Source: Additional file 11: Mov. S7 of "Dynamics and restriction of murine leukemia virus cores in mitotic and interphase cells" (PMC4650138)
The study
The authors infect human U2OS-derived cells carrying the MLV receptor with MLV particles whose cores contain GFP-p12, and image the virus live in interphase cells and in cells arrested in mitosis.

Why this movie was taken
To look closely at virus and internal membranes in a mitotic cell. U/R/H2A-RFP cells had their membranes labelled with the lipophilic dye DiD, were arrested with nocodazole (which depolymerises microtubules), infected, and viewed 1 h later. Single panel, magnified from a confocal mid-plane inside the cell. Green: viral cores; red: DiD membrane, here a compartment the paper calls an endosome; blue: H2A-RFP chromosomes (pseudocolour). Green over red looks yellow, green over blue cyan. A core at the chromosome is included as a reference. Signals are time composites: signal is added up over time, so a patch shows the area covered so far, not the object's size at that moment. 0.8 frames per second; clock (min:s) 00:00 to 03:54. Scale bar 1 µm.

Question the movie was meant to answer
How do the viral cores move relative to the DiD-labelled compartment and the chromosome?

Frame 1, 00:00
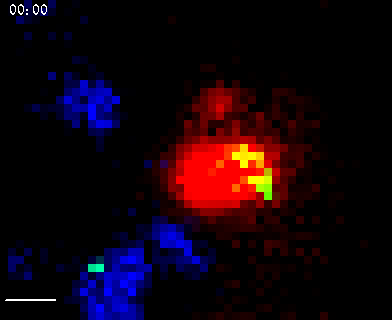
MLV enters by fusing its envelope with a host membrane, at the surface or after endocytosis, and releases a core carrying the viral genome and p12. Other work shows that MLV cores do not cross an intact nuclear envelope and dock on chromosomes when it breaks down (PMC3531515); p12 binds capsid at one end and nucleosomes at the other (PMC6021111). Here GFP-p12 reports the cores, DiD the membranes and H2A-RFP the chromosomes. Nocodazole holds the cell in mitosis and removes microtubules, so motor transport along them should not drive movement. What remains is diffusion, actin-dependent motion or chromatin tethering, and the movie tests whether cores travel with the membrane compartment or with the chromosomes.

At the start, H2A-RFP marks separate chromatin masses, consistent with condensed chromosomes, one lying only about half a micrometre from a DiD-rich compartment about 2 µm wide. GFP-p12 overlaps one side of that compartment, facing away from the nearest chromatin. The movie's caption describes one or two cores engulfed by this endosome, although overlap at this resolution cannot separate inside from surface. The ragged patch, about 0.8 by 1.1 µm, is far larger than a roughly 100 nm core even after optical blur, so it probably reflects two cores or movement during the exposure. The reference core sits compactly at a chromosome edge, apparently already docked.

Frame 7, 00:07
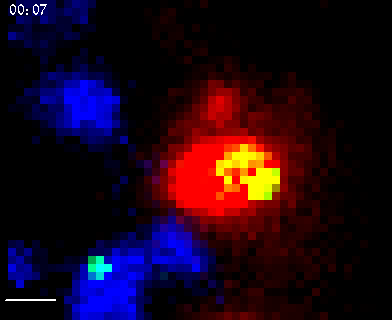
The cores at the DiD compartment are moving locally but not leaving it. In 7 s, the area covered by GFP-p12 has more than doubled, from a crescent along one side to an irregular, partly open patch just over 1 µm across. Most of the gain came in the first 3 to 4 s and ran inward over the compartment, with only a thin margin added outside. The compartment's own area grew by about a third, with 0.15 to 0.2 µm added on each side, so its jitter alone is unlikely to explain the GFP-p12 spread. Jiggling of one or two cores on or inside the membrane would fit. The composite behaves as a record of the brightest value each point has reached, so noise can still enlarge the patch early on. A freely diffusing core of this size could probably have wandered farther, so I suspect confinement by membrane, without microtubule transport.

The reference core has covered only about 0.5 µm and stays on its chromosome edge, as expected of a tethered particle. Faint DiD and H2A-RFP signals now meet between compartment and chromosome, but no core has crossed, and the contact may combine brightest values from different moments.

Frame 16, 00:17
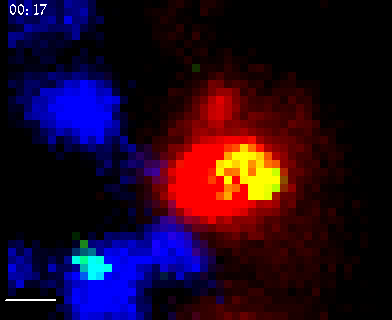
The chromatin-associated core is now the more mobile of the two, while the cores at the DiD compartment stay where they were. From about 8 to 17 s, GFP-p12 on the chromosome spread from a compact spot to a trail about 0.8 µm wide, shifting along and slightly beyond the chromosome edge. H2A-RFP also gained ground along that edge, and much of the new GFP-p12 area overlaps it, so the core is probably being carried by a chromosome that jostles or rotates. Local slack in a p12 tether would look similar, and the faint outermost signal is too weak to show detachment. The other chromosome widened its footprint too, while the DiD compartment barely shifted, which argues against whole-cell drift.

At the compartment, GFP-p12 mostly filled small gaps and added a thin outer margin. Staying within this small area fits confinement in or on membrane. The slowing alone is weak evidence, because the DiD and H2A-RFP footprints also grew fastest in the first seconds, as any such composite does. No core has bridged the narrow gap to chromatin, even though faint H2A-RFP now reaches the DiD fringe a little more.

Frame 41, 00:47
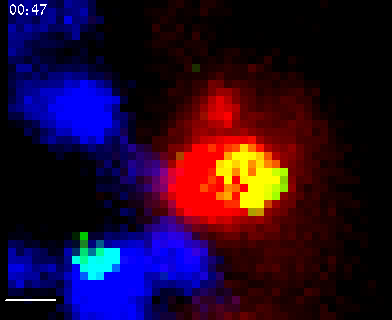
The chromatin-associated core keeps exploring a small zone without leaving its chromosome, as a flexible tether would allow. By about 23 s, GFP-p12 had strengthened in a thin spur reaching roughly 0.3 µm past the H2A-RFP edge. The spur then stopped lengthening, and from about 30 s new signal appeared along the chromosome in the opposite direction, widening the trail to nearly 1 µm. The spur, faint earlier, now looks like a real excursion followed by return, though a thin chromatin loop or a second core could explain it.

Cores at the DiD compartment made one more distinct step. Between about 30 and 36 s, GFP-p12 reached a strip up to 0.3 µm deep on the flank toward the core-bearing chromosome's lobe, while the DiD outline there did not move. The covered patch is now about 1.4 µm across and gained very little in the last 10 s, which fits confinement. Weak, isolated GFP-p12 points appeared toward the chromatin-facing side from about 19 to 22 s but gained no connecting track, so they are probably noise or fleeting visits. H2A-RFP and DiD overlap more there, yet no core has transferred to chromatin.

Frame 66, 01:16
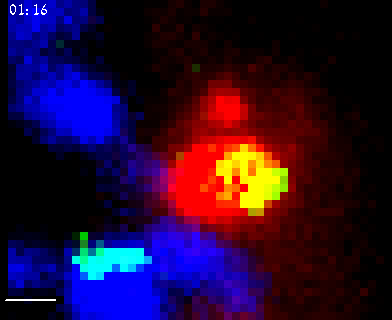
The chromatin-associated core makes its largest excursion so far, and its chromosome appears to move with it. Between 00:47 and about 00:56, the GFP-p12 trail lengthened along the chromosome by roughly 0.5 µm, then gained only a small, dim tip by 01:07, reaching about 1.5 µm in total. H2A-RFP spread the same way, toward and beneath the DiD compartment, with the fainter neighbouring lobe advancing by up to about 1 µm. This shared direction strengthens the idea that a tethered core is carried by jostling chromatin. The chromatin kept spreading after the core's trail had nearly stopped, so rotation or some sliding of the core could also contribute.

The cores at the DiD compartment covered no visible new area in 29 s, as expected of confinement; a composite cannot show whether they still jiggle within it or have stopped. Nearby, a small DiD-positive body, probably a vesicle, broadened its footprint slightly. Chromatin drew nearer to the compartment's fringe, yet no core passed across, so proximity alone has not produced transfer.

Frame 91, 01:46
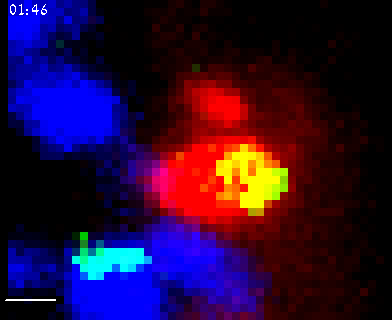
Membranes and the upper chromosome shift together, but neither group of viral cores reaches new territory. From about 01:26, the DiD compartment advances about 0.25 µm on its chromatin-facing side. The neighbouring vesicle spreads about 0.4 µm the same way, mostly after 01:36. The upper chromosome, which carries no core, also widened its H2A-RFP footprint in roughly this direction, by up to about 0.4 µm on its side away from the compartment, starting around 01:26 to 01:32. Three neighbours moving alike suggests a shared local displacement of cytoplasm. In other cells, actin propels mitochondria in metaphase and in nocodazole (PMC11076292), so actin is a possible driver here, as is passive jostling.

The core-bearing chromosome barely changed, so simple drift of the whole field is unlikely.

GFP-p12 at the compartment did not extend its outer boundary with the advancing membrane edge, though a few interior points brightened at about 01:45. The membrane may have bulged locally, or the cores may have moved with it inside area already covered, where movement is hard to see. The near standstill of both GFP-p12 patches also fits fading GFP or cores leaving focus, so this plateau is weaker evidence for confinement than the earlier one. Still, no visible core has passed to chromatin.

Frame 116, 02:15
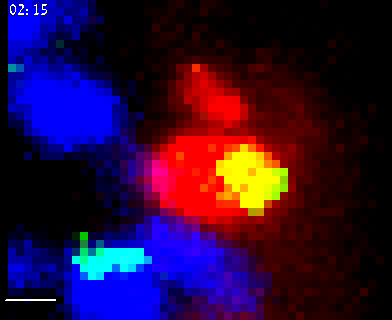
The cores at the DiD compartment are moving again inside territory they had already enclosed, perhaps carried by the compartment. GFP-p12 filled several interior gaps in the first 4 to 6 s and others near 02:04 and 02:10, while its outer boundary stayed put. The filled gaps lie on the chromatin-facing half of the patch. The compartment's DiD edge crept on in that direction until about 02:06, about 0.1 µm more, so cores moving with their membrane would fit as well as cores moving inside it. Either way they stay with the compartment. The activity also weakens my earlier worry that these cores had faded or left focus.

The neighbouring vesicle lengthened its footprint by about 0.3 µm away from the compartment, until about 02:09. The compartment's vesicle-facing margin filled out slightly on the chromatin side. Local deformation or cytoplasmic displacement is probable. The vesicle's footprint now covers an isolated weak GFP-p12 point recorded at about 00:12, but the composite cannot show that they met.

The chromosome-docked core covered no new ground, although the part of its chromosome nearest the compartment gained roughly 0.1 µm toward it. A faint GFP-p12 spot appeared by 02:02 at the upper chromosome's far edge; with no track from the compartment, it may be noise or another core, not evidence of transfer.

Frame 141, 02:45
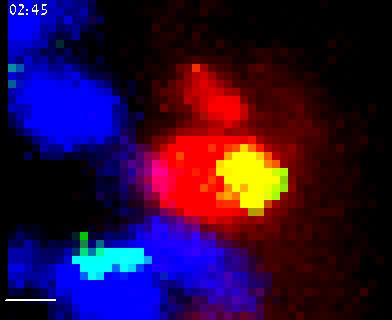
The core-bearing chromosome is now shifting or deforming away from the DiD compartment, without carrying its core onto new ground. Its H2A-RFP footprint widens by about 0.3 µm on that side, starting around 02:31 and mostly done by 02:40. GFP-p12 does not spread with it, but this need not mean the tether has failed. The earlier trail is about 1.5 µm long, so a core carried 0.3 µm could stay within it unseen; local chromatin bending or rotation would also fit.

The cores at the compartment fill one more interior gap and leave their outer boundary unchanged, so confinement still holds. Late in the interval, the neighbouring vesicle's dim DiD margin spreads slightly toward the upper chromosome, probably by cytoplasmic jostling.

A second faint GFP-p12 point appears by 02:31, about 0.3 µm from the first at the upper chromosome's far edge. This clustering makes pure noise less likely and hints at another core there, but no track links it to the compartment.

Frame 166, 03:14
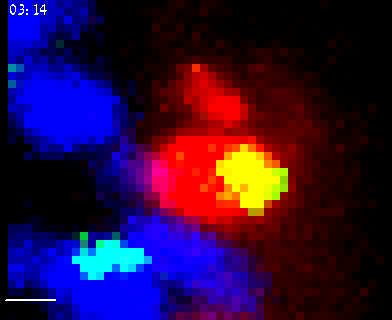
The chromosome-docked core is moving again, and new signal places it back near the middle of its trail. GFP-p12 reappears brightly at 02:46 beside the older spur, roughly 0.8 µm back from the far end reached earlier, so the core must have returned unseen over covered ground, unless a second core sits there. From there it gains 0.15 to 0.3 µm on the side facing the gap between the chromosomes and starts to step along the edge toward the far end by 03:14. H2A-RFP creeps about 0.3 µm into that gap along the same edge, mostly from about 02:55 to 03:07, so chromatin probably carries a tethered core; slack in the tether could add to it. This renewed movement makes bleaching or focus loss a poor explanation for the core's earlier standstill.

The cores at the DiD compartment gain no visible area, and the compartment's outline holds. Faint H2A-RFP strengthens between the upper chromosome and the compartment, suggesting that chromatin, more than membrane, is shifting there. The docked core's new ground is continuous with its own trail, so it shows no transfer from the compartment.

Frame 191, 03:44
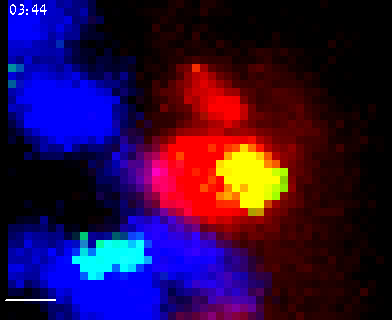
The chromosome-docked core is travelling along its chromosome toward the far end of its trail, beside the DiD compartment, a second time. New GFP-p12 advances in order along the edge, brightly at about 03:19, 03:32 and 03:35 to 03:38, with a faint trace farther on by 03:43. This covers about 0.5 µm on the side facing the gap between the chromosomes and begins to fill the notch at that end. Most of this ground already carried H2A-RFP, so a tethered core swinging locally, rebinding along the edge, or carried by jostling chromatin are all possible. The trail stays attached to the chromosome.

Chromatin is also shifting elsewhere. From about 03:25, H2A-RFP spreads steadily into the space between the two upper chromatin masses. Over the same time the upper chromosome gains up to about 0.3 µm on its flank facing the vesicle. Faint H2A-RFP also strengthens over the compartment's chromatin-facing fringe. With microtubules depolymerised, passive or actin-driven jostling is probable.

The DiD compartment and its cores gain almost no visible area. Chromatin has therefore come to overlap the membrane fringe more while the cores remain on the far side, which fits confinement there and shows no transfer.

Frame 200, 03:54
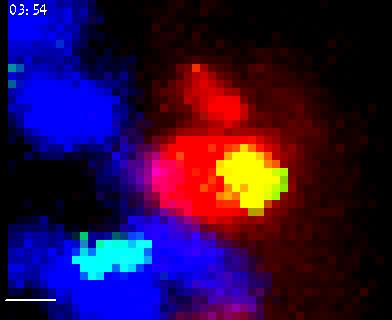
The chromosome-docked core completes its second run along the chromosome, toward the end beside the DiD compartment. By about 03:51, GFP-p12 has brightened in the rest of the notch there, a gain of only about 0.15 µm. H2A-RFP already covered this ground and barely changes there, so local swinging on a tether or jostling chromatin would both fit. The compartment creeps only slightly at its outer shoulder on the vesicle side, and its cores gain no visible area.

Over nearly four minutes, then, the two groups have behaved differently. The docked core ran along a trail about 1.5 µm long, went back at least 0.8 µm, and advanced again, always joined to its chromosome. The other cores stayed on one side of the compartment and retraced a bounded patch, even while the compartment's edge shifted by about 0.4 µm. Chromatin came to overlap the opposite fringe without any visible transfer, so open mitotic chromatin nearby was not enough to capture them. Probably membrane still holds them, perhaps before fusion, as the caption's description of engulfed cores implies, though these composites cannot distinguish cores inside the compartment from cores on its surface.

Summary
MLV cores must get free of the membrane they entered through and reach chromatin, where p12 is known to tether them during mitosis (PMC3531515, PMC6021111). Here GFP-p12 cores appear in both situations in one nocodazole-arrested cell. The cores at the DiD compartment, one or two by the caption, spread across one side of it within seconds. They made a last outward step at about 00:30 to 00:36, and their outer limit was then nearly fixed at about 1.4 µm across. Afterwards they mainly filled interior gaps, notably between 01:45 and 02:19, so they were still moving within bounded territory. The docked core explored a short spur by 00:23, then ran along its chromosome to about 01:07. It reappeared near the middle of its trail at 02:46 and advanced again in steps until 03:51, never separating from chromatin. Chromatin shifted too, sometimes in the same direction as this core. Between about 01:26 and 02:09 the compartment, its neighbouring vesicle and, at first, the upper chromosome moved alike by 0.2 to 0.6 µm. With microtubules depolymerised, diffusion, actin and cytoplasmic jostling are the likely drivers. No transfer to chromatin was visible.

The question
The movie answers this partly. Cores at the DiD compartment moved locally but stayed with it: 00:00 to 00:47 shows the spread, and 01:46 to 03:54 shows gaps filling inside an unchanged boundary. The docked core stayed on its chromosome along a trail of about 1.5 µm (00:47, 01:46, 03:54), running out, back and out again. Chromatin came to overlap the compartment's opposite fringe without acquiring visible cores. Each point keeps the brightest value it reached, so new ground can be timed but returns over bright ground are hidden. The composites therefore cannot separate tethering from confinement or count cores. The compartment's chromatin-facing edge advanced about 0.4 µm while GFP-p12 filled the chromatin-facing half of its patch, which hints at co-transport, but over too short a distance to prove it. Whether cores sat inside the membrane, as the caption's "engulfs" implies, or on it or beside it remains unresolved here.

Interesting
1. The compartment-associated cores used only one side of a roughly 2 µm compartment, and their outermost signal lay where DiD was dimmer. They may occupy a membrane subdomain, an adjoining DiD-poor vesicle or the cytosolic face. The asymmetry is clear, its cause uncertain, and channel offset could contribute. Correlative electron microscopy and a fusion reporter would test this.

2. The docked core covered about 1.3 µm along the chromosome edge from 00:23 to 01:07 and about 0.8 µm again from 02:46 to 03:51. Docked wild-type cores elsewhere looked motionless on mitotic chromosomes for up to about 150 s (PMC3531515). This movement could reflect p12 rebinding successive chromatin sites, or a fixed tether carried by a rotating chromosome. On the first run the body of the chromosome spread only about 0.5 µm the same way, less than the core. I have moderate confidence in the pattern, low in mechanism. Uncomposited 3D tracking against a labelled chromosomal locus, with p12 tethering mutants, would separate them.

3. The neighbouring vesicle and the compartment moved the same way without microtubules, from about 01:26 to 02:09. Actin waves move mitochondria in metaphase and in nocodazole-treated interphase cells (PMC11076292), and something similar may displace mitotic endosomes. Confidence is low, because composites turn drift into elongation. Latrunculin treatment with raw-frame tracking would test it.

